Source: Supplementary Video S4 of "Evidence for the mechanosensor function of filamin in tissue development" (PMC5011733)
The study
The authors engineer the Drosophila filamin gene cheerio so that the protein's C-terminal mechanosensor region (MSR) needs less force to open, needs more force to open, or is missing, and examine the effects on egg development and on ring canals, the actin-rich rings of the egg chamber.

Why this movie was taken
It belongs to a set of fluorescence recovery after photobleaching (FRAP) movies, one per genotype. This one shows a single ring canal from a homozygous cher[ΔMSR] fly, whose Cheerio lacks the MSR but keeps the dimerization site. The single grey channel is GFP-tagged Cheerio in a living, cultured egg chamber (stage 4 for the FRAP analysis). Each frame is a maximum intensity projection of a confocal z-stack (8 µm range, 0.23 µm steps). A small sector of the ring was bleached with a 405 nm laser just after the first frame. Frames are 30 s apart for 15 min; the printed clock runs from -30 s to 900 s. No scale bar is visible in the frames supplied.

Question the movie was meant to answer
Does fluorescence return to the bleached sector when the MSR is missing, and if so, how much and how quickly?

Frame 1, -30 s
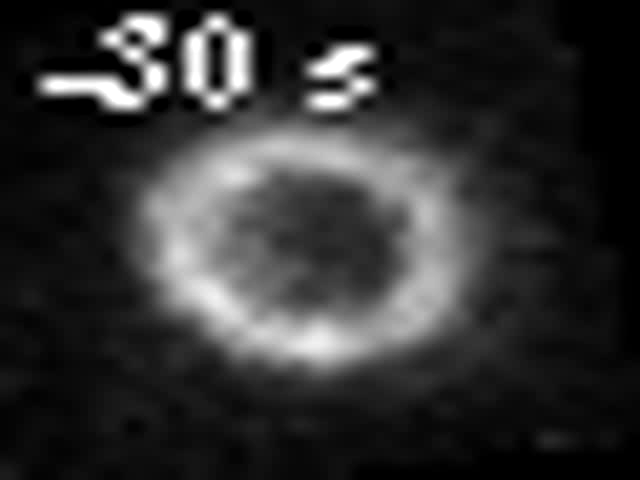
A ring canal is a stable cytoplasmic bridge between sister germline cells, left behind when their divisions stop short of complete separation. Through it, nurse cells pass RNA, proteins and organelles toward the oocyte. An actin-rich rim holds the bridge open and grows as the egg chamber develops. Cheerio, the fly filamin, dimerizes and crosslinks that actin; from other work, its MSR is thought to open under tension and expose binding sites for partner proteins.

This Cheerio lacks the MSR but can still dimerize, and here it forms a complete ring around a much dimmer lumen, with little signal in the neighbouring cytoplasm. So the MSR is not needed for Cheerio to accumulate at this canal, probably because actin binding and dimerization suffice. The ring is uneven, with brighter patches along one side; these could be denser protein or a tilted rim stacked up by the projection. The faint haze in one part of the lumen fits such a tilt.

This is the intact state before bleaching. A single image cannot tell whether these molecules are locked in place or constantly swapping. Because bleached GFP stays dark, any recovery would require unbleached Cheerio to arrive from the cytoplasm or from neighbouring rim.

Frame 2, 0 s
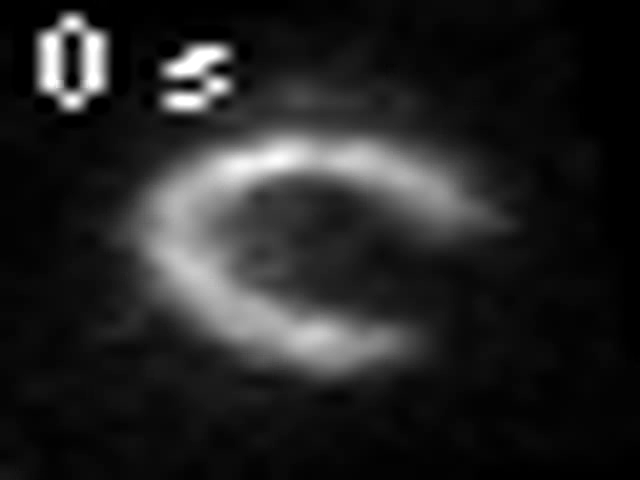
The laser has silenced the GFP on one sector of the rim, leaving an open arc of fluorescent Cheerio. The bleached Cheerio molecules are probably still in place, crosslinking actin but no longer visible, so the gap marks a labelled population rather than a missing piece of canal. The sector is nearly as dark as its surroundings, so almost any signal that returns there will report newly arrived unbleached protein. Its edges are still distinct, so Cheerio has not visibly spread into it from the neighbouring rim by this first image.

The surviving arc keeps its overall curve, which argues against the canal having collapsed. The arm that now tapers slightly outward probably reflects a small shift or tilt of the canal, though a local mechanical effect of the laser cannot be excluded. The brightest stretch has also moved to another part of the rim, so the earlier patches are better explained by tilt and projection than by fixed dense deposits of Cheerio.

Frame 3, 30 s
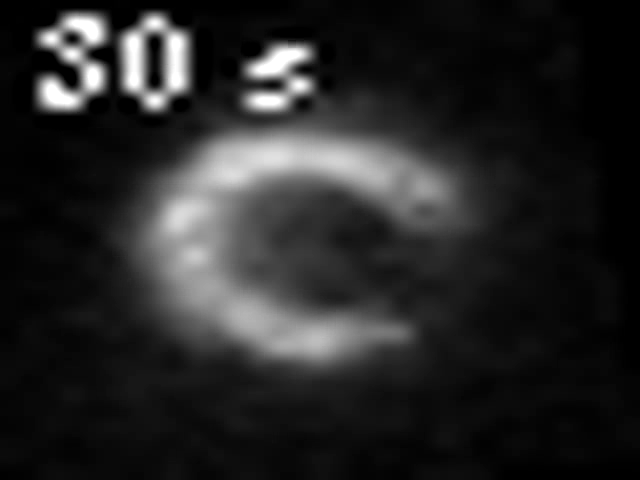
Cheerio lacking the MSR has barely begun to return to the bleached sector after 30 s. A faint haze there has gained about 7% of the original rim signal, but it has no rim shape, stays about as dark as the lumen, and neither end of the fluorescent arc has clearly advanced into it. Freely diffusing protein would be expected to cross so short a distance within seconds, so most Cheerio in the rim is probably held on actin, even without the MSR. Slow exchange is still possible: bleached molecules must first release their sites, and the dim cytoplasm suggests few unbleached replacements are at hand.

The outward taper on one arm has gone and that end is now blunt, which favours a small movement or tilt of the canal over lasting laser damage. Small bright spots have appeared on the rim opposite the gap. They could be local clusters of Cheerio, but since the brightness pattern has changed in every frame so far, shifting projection or noise is as likely, and they are not evidence of recovery.

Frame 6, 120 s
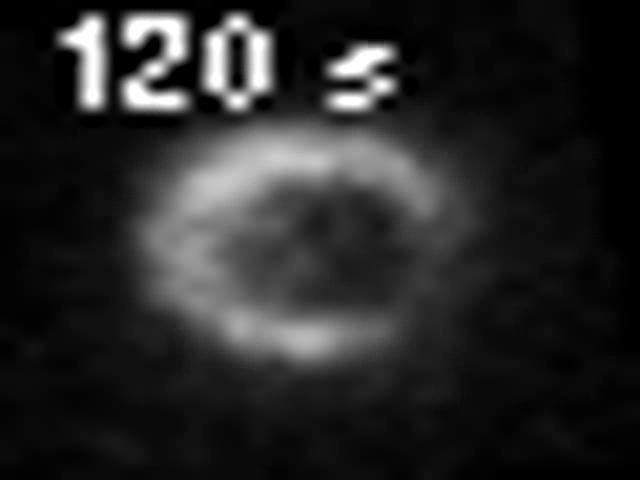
Cheerio lacking the MSR now appears to be re-entering the bleached sector. A faint band follows the missing part of the rim and nearly joins the two ends of the arc. It is slightly brighter than the lumen beside it but far dimmer than the unbleached rim. The return built up gradually over this interval, which supports slow exchange: bleached molecules probably release actin over minutes, and fluorescent ones take their sites. The band spans the sector but is strongest near one end, so supply from the cytoplasm, from neighbouring rim, or both remains possible. Some of this faint signal could be blur from a slight tilt or focus shift, so the trend needs to continue.

The unbleached rim has dimmed, probably through imaging bleaching or focus change, with loss of labelled Cheerio by exchange a possible smaller contribution. The bright spots seen at 30 s did not persist, so they were probably not stable Cheerio clusters. The canal keeps its overall shape.

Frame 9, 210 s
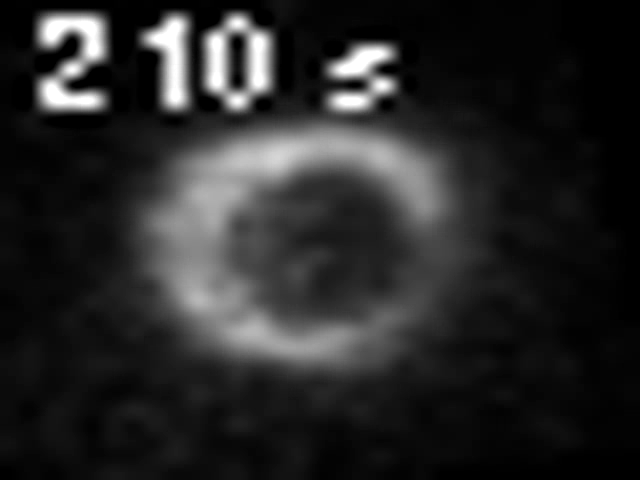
Cheerio lacking the MSR keeps returning to the bleached sector, slowly and only in part. The faint band seen at 120 s has persisted and strengthened, and now closes the ring, clearly above the lumen but still well below the unbleached rim: roughly a third of the lost signal has come back, judged against that rim. Because it has lasted while the canal shifted, blur alone is now a less likely explanation, and gradual replacement of bleached molecules by fluorescent ones is better supported.

The two ends of the sector differ in this frame. One arm fades gradually into the gap, whereas the other stops abruptly. That other arm was graded at 150 and 180 s, so its step may be tilt or noise and cannot say whether new Cheerio binds from the cytoplasm or spreads along the rim. The sector has brightened through its middle as well as near its ends, which fits binding along its length.

The rim opposite the gap remains uneven but is no broader than at 120 s, so it gives no sign of added Cheerio. The canal stays open.

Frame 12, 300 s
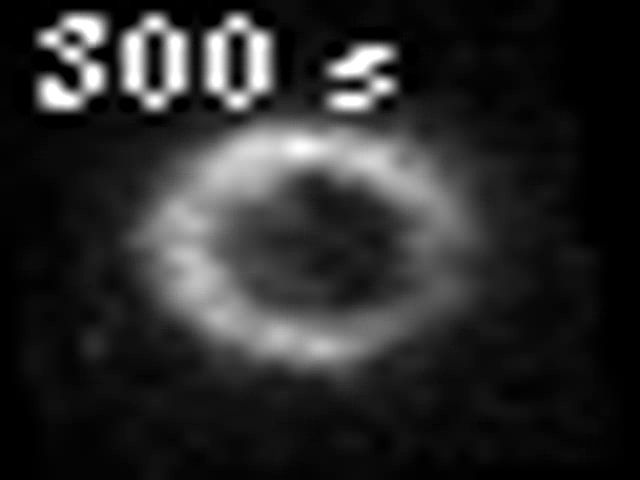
Cheerio lacking the MSR is still refilling the bleached sector, which now reads as a continuous, dimmer stretch of rim rather than a gap. Its signal has grown by about a fifth since 210 s. Part of the gain must be discounted, because the unbleached rim is also some 7% brighter. New Cheerio is unlikely to have been added everywhere so quickly, so focus or tilt probably contributes.

Both arms now grade into the sector. Short-range release and rebinding from neighbouring rim could soften the boundary in this way, and so could binding from the cytoplasm across a boundary that the laser left blurred, or a slight tilt. The middle of the sector remains dimmest, which fits either some entry from the ends or incomplete binding throughout.

A bright spot beside the sector at 240 s was gone 30 s later, so it was probably a passing particle or cluster, not lasting recovery. The lumen stays open while Cheerio exchanges.

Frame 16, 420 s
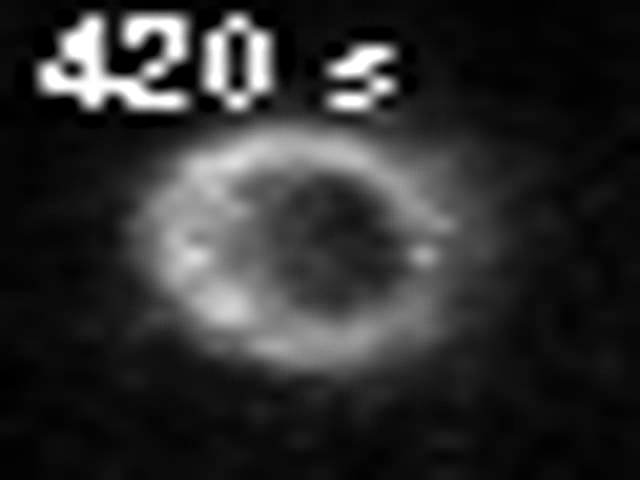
Cheerio lacking the MSR continues to replace bleached molecules in the rim, and the contrast between the bleached sector and its neighbours has narrowed further. The sector fills gradually along its length between 330 and 420 s, with only a shallow dip in its middle and no front advancing from either end. That pattern fits binding throughout the sector, probably from the cytoplasm, though over so short a distance release and rebinding from neighbouring rim could look the same.

The convergence comes almost entirely from the sector, which has gained about a fifth since 300 s while the unbleached rim has changed by only a few per cent. About 60% of the lost signal has now returned, judged against that rim, so exchange is substantial but still incomplete.

The bright spot now in the sector is new in this frame, so it could be a small Cheerio cluster or noise. The opposite rim looks broader and patchy toward the lumen, more likely from tilt than from remodelling. The canal stays open.

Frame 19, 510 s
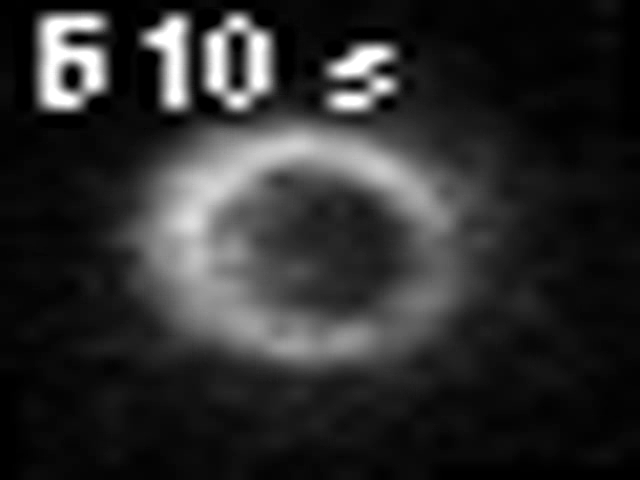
Refilling of the bleached sector by Cheerio lacking the MSR seems to have slowed. The sector still forms a continuous rim, but it gains little over its neighbours in these 90 s, and the adjoining arm is brighter than at 420 s and again ends at a visible step. The images at 450 and 480 s look identical, so their agreement is not independent evidence of a plateau.

A slowdown would fit a quickly exchanging population that has largely turned over, leaving Cheerio that releases actin more slowly. A limited supply of unbleached protein could look the same. The returning step argues against extensive spread along the rim, though edge sharpness has varied with tilt.

The bright spot in the sector was gone by 450 s, so it was probably noise or a transient cluster, not lasting recovery. The opposite rim has become smoother, supporting tilt over remodelling, and the lumen keeps its size while Cheerio exchanges.

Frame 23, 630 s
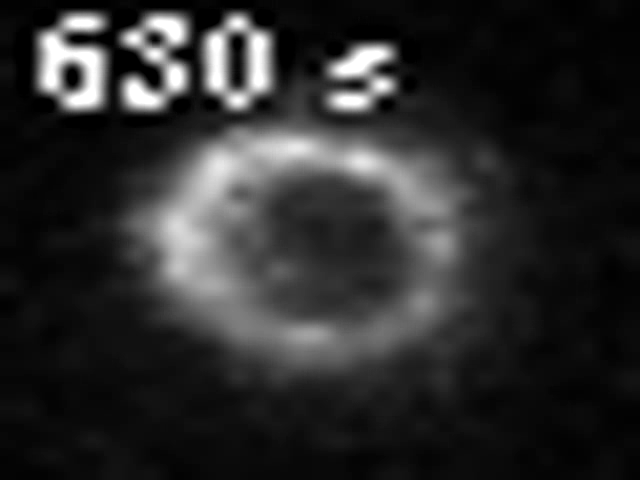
Cheerio lacking the MSR is still replacing bleached molecules, so the slowdown I suggested at 510 s was at most a pause. At 540 s the sector was still an evenly dim band ending in a step against the adjoining arm. By 570 s that step had softened, and the sector has stayed closer to its neighbours since. It now approaches the dimmer parts of the unbleached rim, though it remains well below the brightest stretches.

The real gain is modest. Sector signal is up by less than a tenth since 510 s, and the unbleached rim has dimmed by about as much, so only part of the convergence is new binding. What there is fits a population of Cheerio that releases actin slowly, with unbleached protein still available to take its place. The gain is clearest toward the adjoining arm, so rebinding from neighbouring rim is possible as well as supply from the cytoplasm, although tilt could also favour that end.

The whole rim looks beaded in this frame, inside and outside the sector, so its bright spots are probably noise or focus rather than new Cheerio clusters. The canal stays open.

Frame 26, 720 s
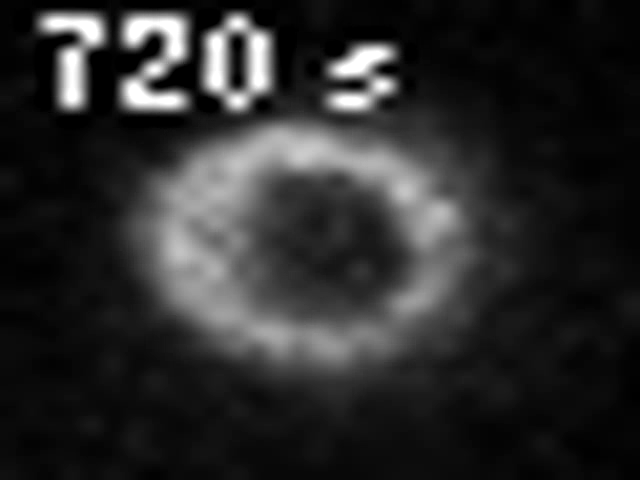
Cheerio lacking the MSR makes a further small return over these 90 s. The formerly bleached sector gains about a tenth in signal, is evenly filled at 690 s, and now stands at about three quarters of its original strength relative to the unbleached rim. At 720 s it again has a dim portion beside a brighter neighbouring arm, a change no larger than the flicker between frames. The brightest unbleached stretches have also faded and spread out, which makes the ring look more even than new binding alone would.

The sector and its neighbours change little relative to each other between 660 and 720 s, so exchange may be nearing a balance, with fluorescent and bleached molecules now mixed through the sector, or continuing too slowly to see here. Any remaining deficit is probably Cheerio held longer on actin, or exchange not yet finished.

The rim opposite the sector has become broad and mottled as its bright outer edge faded, which fits tilt or focus better than Cheerio moving inward. The canal remains open.

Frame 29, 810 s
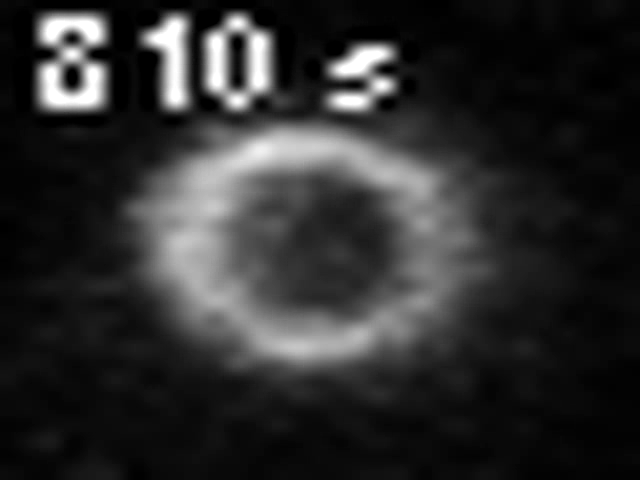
Cheerio lacking the MSR shows no clear further net return over these 90 s. The refilled sector gains a few per cent, but the unbleached rim gains as much, so focus is a likelier cause than new binding and the ratio between them holds at about three quarters. At 810 s the sector looks more diffuse, yet its total signal is no lower than before, so Cheerio has not left the actin. The rim is drawn out into fine streaks on both the sector side and the opposite side, as expected if the canal moved during the scan, which would spread the same signal over a wider area.

With little relative change since about 690 s, the visible recovery is probably near a plateau, though noise could hide a slow rise. At a plateau, Cheerio could still be binding and releasing, with fluorescent arrivals balanced by departures.

The rim opposite the sector narrowed by 780 s and then broadened slightly, further evidence for changing orientation rather than Cheerio moving inward. The canal stays open at much the same size.

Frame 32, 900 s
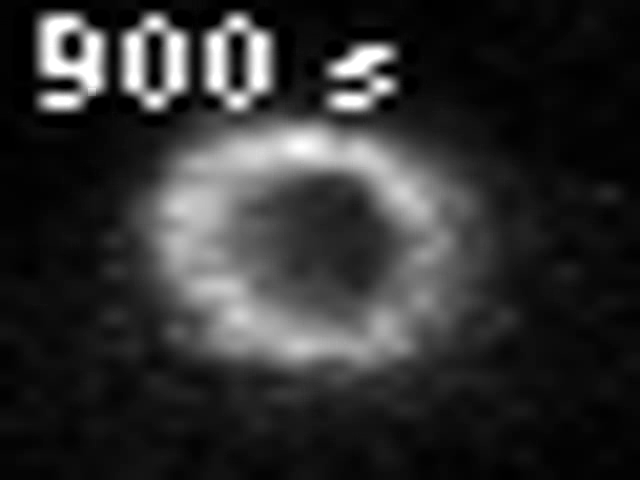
Cheerio lacking the MSR ends the recording with its bleached sector refilled but still below the unbleached rim. At 840 and 870 s the sector was again a smooth band. At 900 s it is patchy and diffuse, yet its total signal is as high as at any time since the bleach. The unbleached rim has brightened too, so there is no relative gain and a plateau remains likely.

Over 15 min, then, Cheerio without its MSR exchanges at this canal over minutes: about 70-75% of the lost signal returns, judged against the unbleached rim, half of that by about 3.5-4 min and nearly all by 11-12 min. Actin binding and dimerization probably hold it in the rim while allowing turnover. The remaining deficit is probably tightly held Cheerio. Imaging losses are a weaker explanation, because they dim the reference rim as well and that rim ends about as bright as it was just after the bleach. Whether the MSR normally slows or speeds exchange needs the other genotypes and measured curves from more canals.

The canal stayed open throughout, so its rim persisted while its Cheerio was replaced.

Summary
A ring canal is a lasting cytoplasmic bridge between germline cells, held open by an actin-rich rim that Cheerio crosslinks. Before bleaching (-30 s), Cheerio lacking the MSR formed a complete ring, so this region is not required for accumulation at this canal. Bleaching silenced one sector (0 s), which had barely brightened and showed no rim-shaped signal at 30 s, suggesting that most Cheerio was held on actin rather than freely diffusing. A faint rim-shaped band appeared in the sector by 90-120 s, closed the ring by 210 s and filled in gradually along its length to 420 s. After an apparent pause at 450-540 s, the sector gained again up to about 660-720 s. From then on it did not gain on the unbleached rim, and at 900 s it was still dimmer. Bleached molecules probably left actin over minutes and fluorescent ones took their sites. The canal stayed open throughout, so its overall structure persisted during this exchange.

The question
Yes: fluorescence returns without the MSR, over minutes and, within 15 min, incompletely. Judged against the unbleached rim, roughly 20% of the lost signal was back at 120 s, 35% at 210 s, 60% at 420 s and 70-75% from about 690 s to the end. Half of the final level was reached in about 3.5-4 min. The unbleached rim fluctuated by 10-15% but showed no net fading after the bleach, so these are approximate values from one tilting canal.

The companion movies, measured the same way, give about 20-25% by the end for Cheerio with a normal MSR, about 10% for the easily opened MSR and about 50-55% for the MSR that resists opening. In these single canals, then, Cheerio exchanges most without the MSR and least when the MSR opens easily. This suggests that an open MSR normally helps hold Cheerio in the rim, probably through partner proteins; filamin's MSR is known to expose such binding sites under small forces [PMC13225219]. One canal per genotype, with different bleached lengths, cannot establish the difference. That needs several canals each.

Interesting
First, the sector filled through its middle about as early as near its ends, with no clear fronts advancing (90-420 s). Cheerio may bind mainly from the cytoplasm. Confidence is low to moderate, since short-range rebinding could look the same, and the unbleached rim beside one end of the sector dimmed by about a fifth relative to the far rim by 570-630 s before partly recovering, which could be loss to the sector or tilt. Bleaching sectors of different lengths, or a whole ring, would test this: supply along the rim should slow as the sector lengthens.

Second, the sector remained at about three quarters of its expected level to 900 s. Some Cheerio may be held longer on actin, perhaps through dimers binding two filaments. Confidence is low to moderate: fading from imaging should dim the reference rim as well, but laser damage to binding sites or a slow late rise could contribute. Longer recordings, unbleached control canals and a dimerization mutant would help.

Third, the rim opposite the sector was often broad toward the lumen (420, 900 s). It narrowed and widened between frames, so tilt is the likeliest cause; an inner layer of Cheerio is possible, with very low confidence. Face-on, higher-resolution imaging with actin and an outer-rim marker would distinguish them.

